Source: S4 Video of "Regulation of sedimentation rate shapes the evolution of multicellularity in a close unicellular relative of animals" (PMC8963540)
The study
The authors measure how fast Sphaeroforma cells sink, apply experimental evolution to S. arctica, and compare cell size, nuclear content and life cycle between evolved lines and between species. Sphaeroforma cells grow as coenocytes: rounds of nuclear division without cytokinesis make one spherical, walled cell with many nuclei, which later cellularizes and releases newborn cells.

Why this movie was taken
To compare the live growth of six species, none of them evolved in the lab. Layout, three columns by two rows: top, S. arctica, S. sirkka, S. tapetis; bottom, S. gastrica, S. nootkatensis, S. napiecek. Names are printed in the first frame but absent from the last. Transmitted light, greyscale; no fluorescent marker is mentioned, and nuclei are not labelled. For live imaging, saturated cultures were diluted 250-fold in fresh marine broth at time 0; temperature for this movie is not stated (12 or 17 °C). One frame every 30 min, 98 frames, clock (h:min) at top left from 00:00 to 48:30. Scale bar 50 µm.

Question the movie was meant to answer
How do the six species compare in cell size, in the timing of their life cycle, and in the arrangement of cells over time?

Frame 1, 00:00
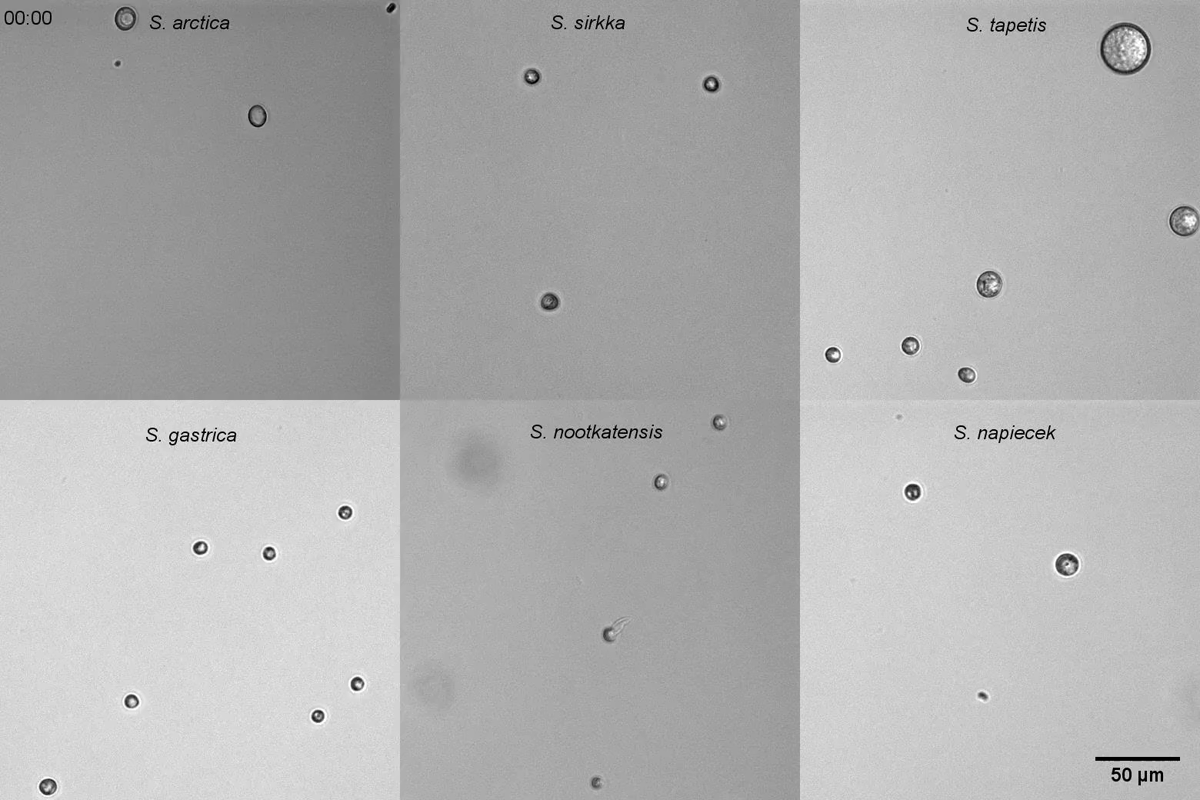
Each Sphaeroforma cell is a walled sphere that grows as a coenocyte: its nuclei divide in a shared cytoplasm, and the cell enlarges without cytokinesis. In S. arctica, other work shows that an actomyosin-dependent ingrowth of plasma membrane then partitions this cytoplasm into many cells, which are released as newborns. The movie follows six unevolved species through this programme. Maximum size reflects how much a coenocyte grows before it cellularizes, and whether newborns separate or stay together decides how clustered the population becomes. Both should affect sinking, since larger cells or clumps settle faster at equal density.

At time 0 the cells have just moved from a saturated culture into fresh broth, and most are small, isolated and presumably carry few nuclei, though nuclei are unlabelled here. S. sirkka, S. gastrica and S. nootkatensis cells are roughly 8–10 µm across. The two S. arctica cells are slightly larger, one of them oval, and the S. napiecek cells are about 10 and 14 µm. S. tapetis is the most mixed, from about 9 µm to a granular sphere near 30 µm, probably a coenocyte that had already grown before dilution. The species therefore do not start fully synchronized, and no internal partitions are resolved in any cell.

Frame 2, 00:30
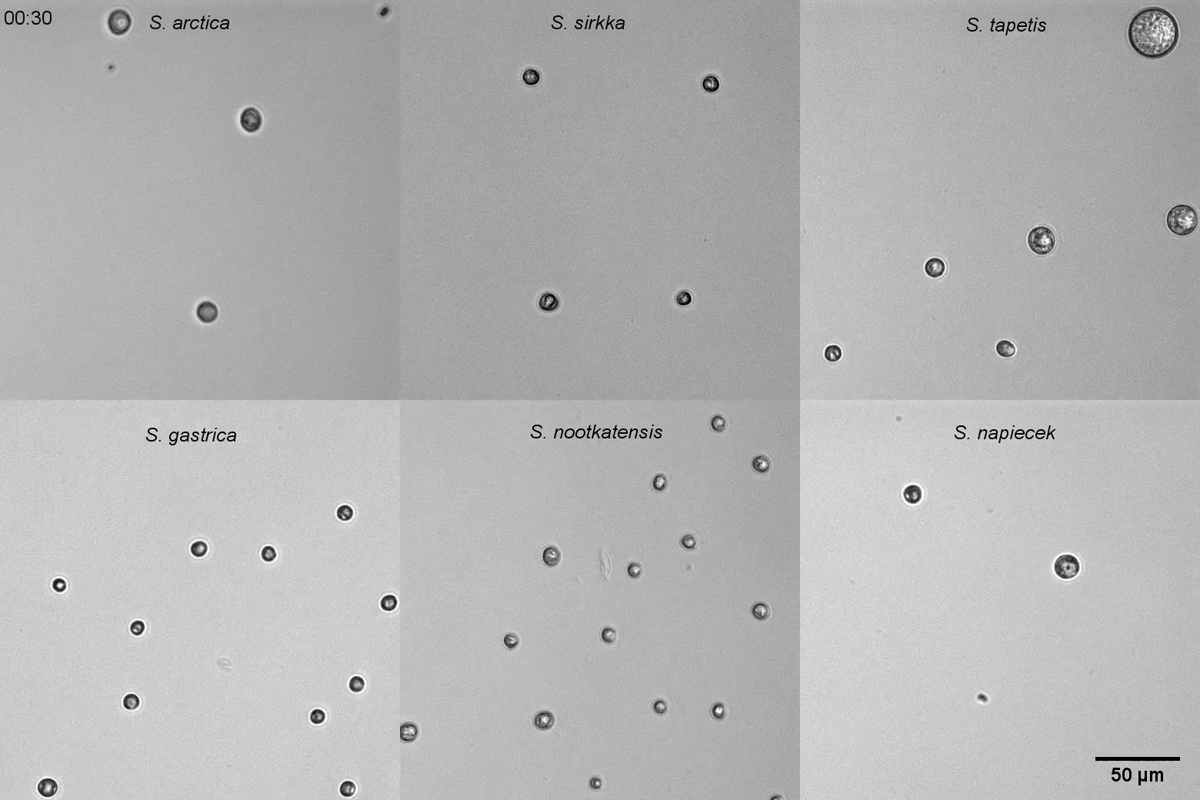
The populations are still settling, and growth is not yet visible. S. nootkatensis goes from four sharply focused cells to about fifteen, and S. gastrica from seven to eleven, while S. arctica and S. sirkka each gain one. The cells already present keep roughly their size and mostly their place, and none disappears to leave a cluster of daughters, so the newcomers are not products of division. They most likely sank into the focal plane from the broth above, or drifted in from the side. The blurred shapes in the earlier S. nootkatensis view fit cells still suspended there.

Several S. tapetis cells, including the large coenocyte, have shifted without changing number, so they are not firmly attached. S. napiecek is essentially unchanged. Arrival numbers also depend on local cell density, so they do not rank sinking speeds. The darker S. arctica outlines are a focus change; slow metabolic recovery and nuclear cycling may have begun, but neither can be seen.

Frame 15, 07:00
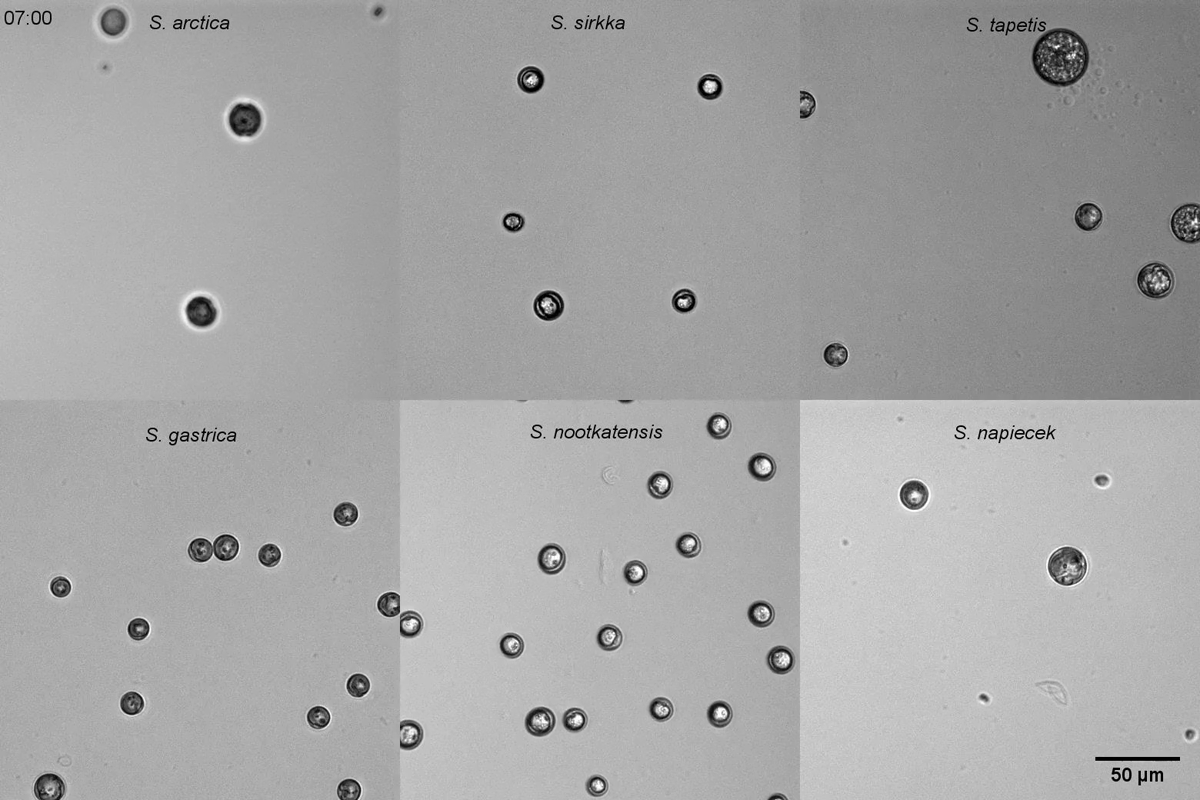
All six species have now entered coenocytic growth: the cells enlarge without dividing, presumably as fresh nutrients support new cytoplasm, vacuole and wall, while unlabelled nuclei probably begin to multiply. The S. napiecek cells swell from about 11 and 15 µm to 17 and 23 µm, a three- to fourfold volume gain. S. nootkatensis and S. sirkka also enlarge strongly, to roughly 13–18 µm, while S. gastrica grows less, to about 12–13 µm. The oval S. arctica cell has rounded up and enlarged, though its defocused edge makes its size uncertain.

The bright interior inside a dark rim in S. nootkatensis and S. sirkka may be a large vacuole surrounded by cortical cytoplasm, although refraction could contribute.

Paired S. gastrica cells arose when a neighbour arrived early, not by division. S. tapetis cells mostly stopped drifting after the first few hours. Small droplets now lie beside its largest coenocyte, but that cell remains intact and slightly larger, so this is not clear newborn release.

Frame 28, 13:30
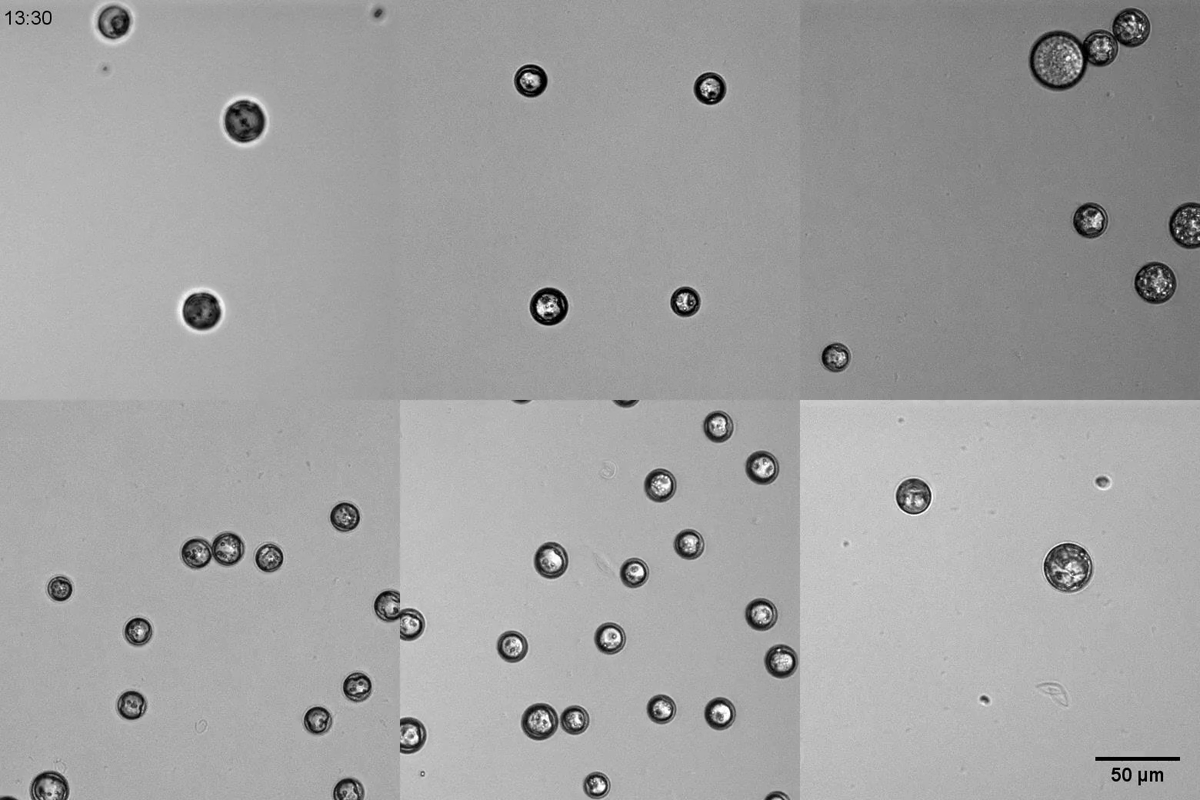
Coenocytic growth continues in all six species, with no resolved cellularization or newborn release in the smaller cells. The S. napiecek cells reach about 21 and 29 µm, roughly doubling in volume, and the sharper S. arctica cells reach about 24 µm. The largest S. sirkka and S. nootkatensis cells are near 22 µm, while most S. gastrica cells remain smaller, about 15–18 µm. Bright compartments and darker strands inside many cells probably reflect vacuoles crossed by cytoplasm; nuclear cycles remain unseen.

The largest S. tapetis coenocyte differs: it stays near 33 µm while its coarse granules give way to a fine, even mosaic. It has probably stopped growing and may be cellularizing, although reorganized vacuoles or lipid droplets could look similar. The droplets beside it dispersed without visible newborns.

Two S. tapetis cells, already about 21 µm, drifted in and came to rest against it, so this cluster formed by contact, not division. A small S. sirkka cell drifted away intact.

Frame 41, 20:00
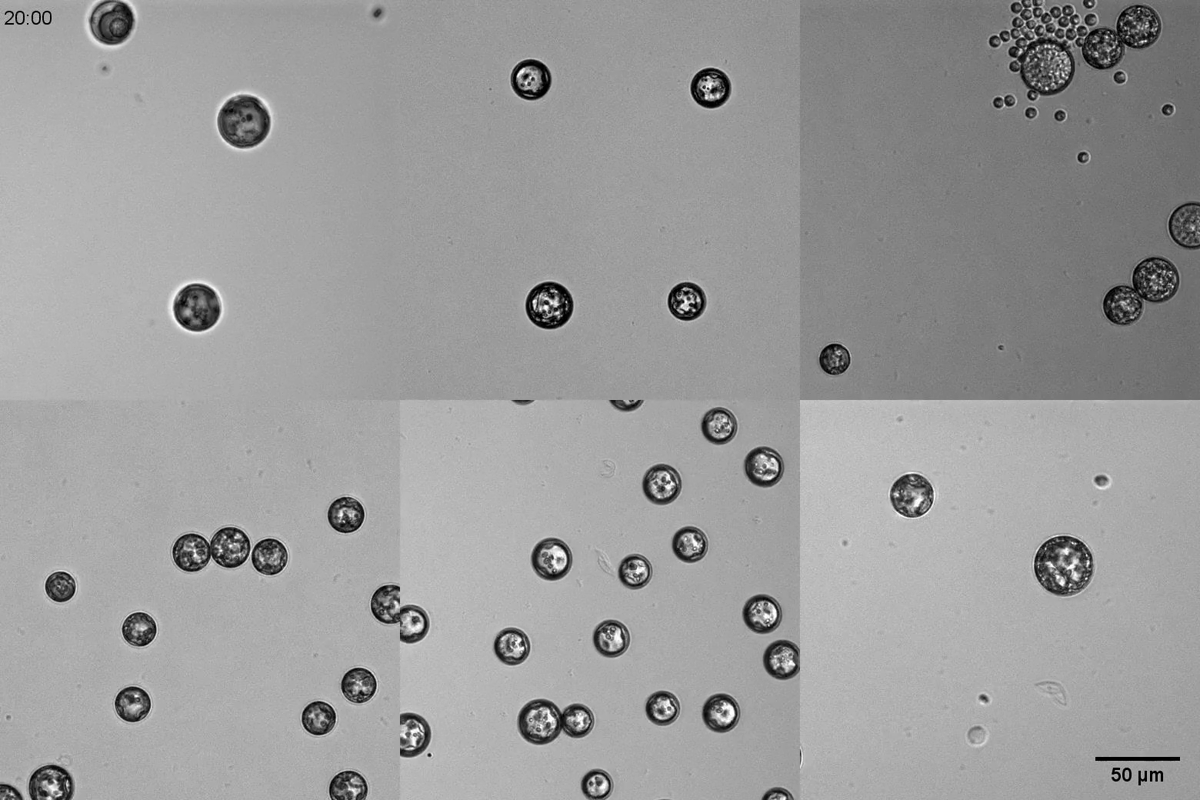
The largest S. tapetis coenocyte now begins to release daughters: one or two newborns touch its wall at 17:30, and by 18:00 more than 20, each about 6 µm across, surround it, mainly along one side. This supports the earlier reading of its fine mosaic as cellularization. The sudden appearance suggests a local opening in the mother wall, though no rupture is resolved and the newborns could in principle have come from above. The mother sphere keeps nearly its original diameter and mosaic, so most of its contents remain inside and its cycle is not yet complete. Some newborns disperse by 20:00, while others stay loosely grouped. This coenocyte's head start at dilution partly explains its early release.

The other species still grow coenocytically without visible release. The largest S. napiecek cell reaches about 35 µm, S. arctica about 31 µm, S. sirkka and S. nootkatensis about 24–28 µm, and most S. gastrica cells 18–22 µm. Other S. tapetis cells also enlarge, and one at the field edge is becoming finely textured, perhaps approaching cellularization. Another drifted against a neighbour, again clustering by contact.

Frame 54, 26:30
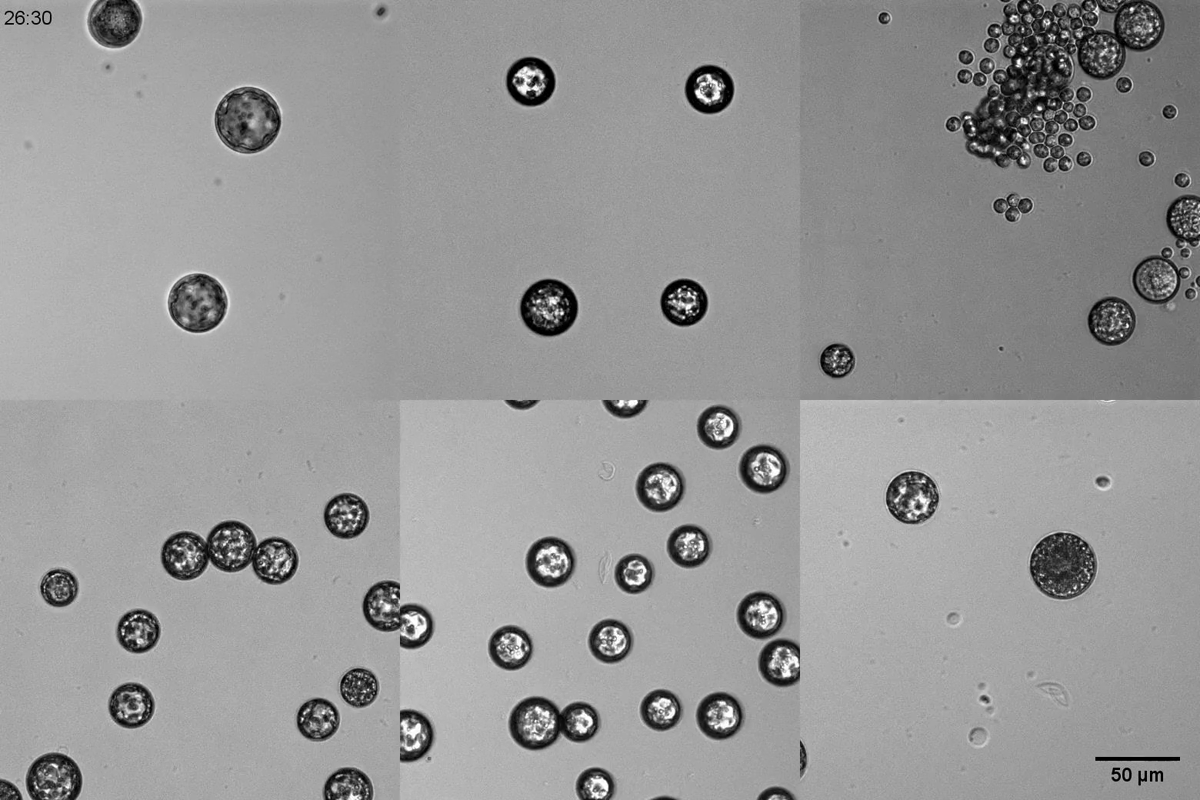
The largest S. tapetis coenocyte now releases the rest of its daughters in a burst, so its release comes in two steps. After the first newborns left, it stayed spherical, grew from about 33 to 37 µm and changed from a pale mosaic to a dark, coarse one; between 23:00 and 23:30 its wall opened on a heap of dozens of newborns about 8 µm across, larger than the first, 6 µm batch at its release. The burst confirms that its mosaic led into cellularization. Most daughters remain clumped, so separation lags behind release.

The pale S. tapetis cell at the field edge repeats the first step: small newborns appear beneath it at 24:30–25:00, and by 26:30 it too is darkening while still spherical. A partial early release is therefore the likeliest source of both batches. A third cell stops near 28 µm and becomes evenly mosaic, probably cellularizing, while its former neighbour grows to a similar size and moves away, showing that contact clusters can come apart.

The largest S. napiecek coenocyte reaches about 40 µm as its bright compartments give way to dark, fine granules, suggesting cytoplasmic reorganization before cellularization. One S. gastrica cell near 23 µm also turns finely granular. S. arctica (to about 40 µm), S. sirkka (34 µm) and S. nootkatensis (30 µm) keep growing without release.

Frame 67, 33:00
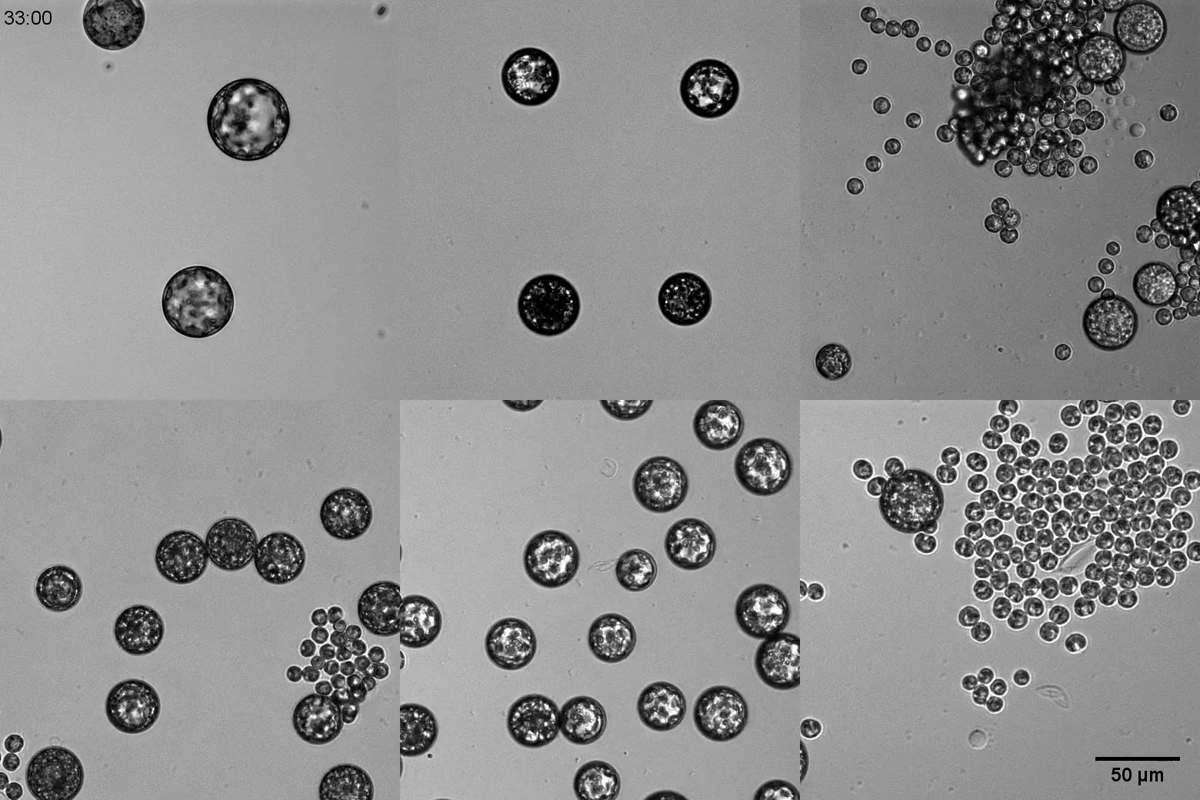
The largest S. napiecek coenocyte completes its cycle and bursts. It is dark and granular at 28:00, then at 28:30 its outline is scalloped by packed daughters and a torn piece of wall peels away, confirming that the granular phase led into cellularization. Only half an hour later, at 29:00, more than 100 newborns, about 9 µm across, lie around the empty wall in a single layer. They spread as a loose sheet, unlike the S. tapetis heap, so they probably adhere less. By 33:00 they reach about 11–12 µm, so growth restarts within hours. Those touching the other S. napiecek coenocyte drifted there.

The finely granular S. gastrica cell also releases about 30 newborns between 29:00 and 29:30, at a much smaller maternal size of 23 µm, and others entering at the field edge from 29:00 point to a second release outside it. Several siblings, and the two lower S. sirkka cells, now darken and turn granular, probably approaching cellularization.

S. arctica keeps growing, to about 49 µm, without release; S. nootkatensis reaches about 33 µm. In S. tapetis, another heap of newborns builds against the field-edge coenocyte from about 30:00, its source unresolved, while the mosaic cell beside it remains intact, so its pre-release phase is long.

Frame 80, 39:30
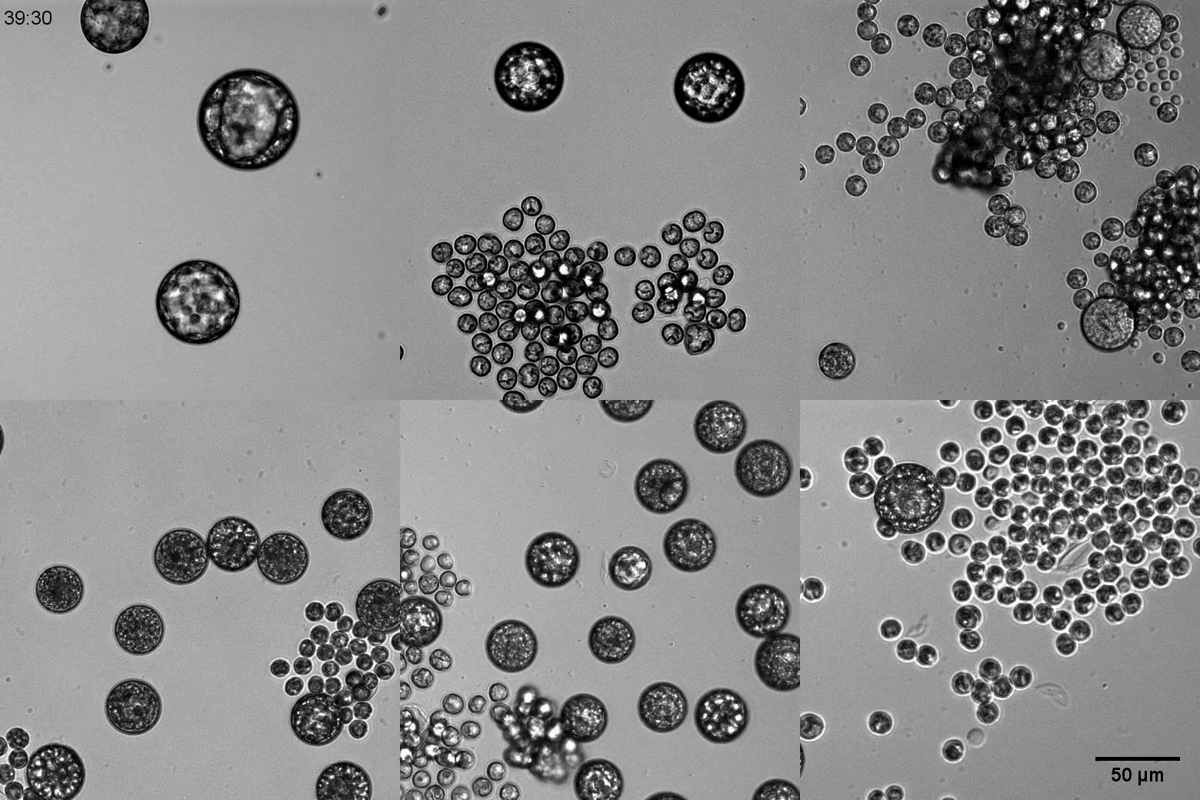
Cellularized coenocytes now release in two more species. Both dark, granular S. sirkka cells burst, one by 34:00 and the other by 35:30, confirming that this state precedes release. Their dozens of daughters first appear as tight heaps, then spread only partly and reach about 12 µm. The smaller mother was only about 31 µm, whereas two neighbours grow past 40 µm still intact, so size alone does not trigger release.

In S. nootkatensis, a coenocyte at the field edge releases by 35:00 and one of a touching pair by 35:30; its partner stays intact, so release is not passed on by contact. Most others stop growing near 32–33 µm as their bright compartments give way to fine granules, probably approaching cellularization.

In S. tapetis, the cell that turned mosaic at about 26:30 coarsens and darkens after 34:00 and bursts between 38:30 and 39:00, some 12 hours later, leaving a heap of daughters around its wall. By 39:30 two pale mosaic cells beside the first heap are fringed by about 20 newborns, 6–7 µm across, while both stay spherical; this again fits a small early release before the main burst. The lower neighbour of the burst cell has now become mosaic in turn.

The granular S. gastrica cells neither enlarge appreciably nor release, while their earlier newborns grow. S. arctica alone shows no release, its largest cell reaching about 60 µm, and the remaining S. napiecek coenocyte reaches about 41 µm.

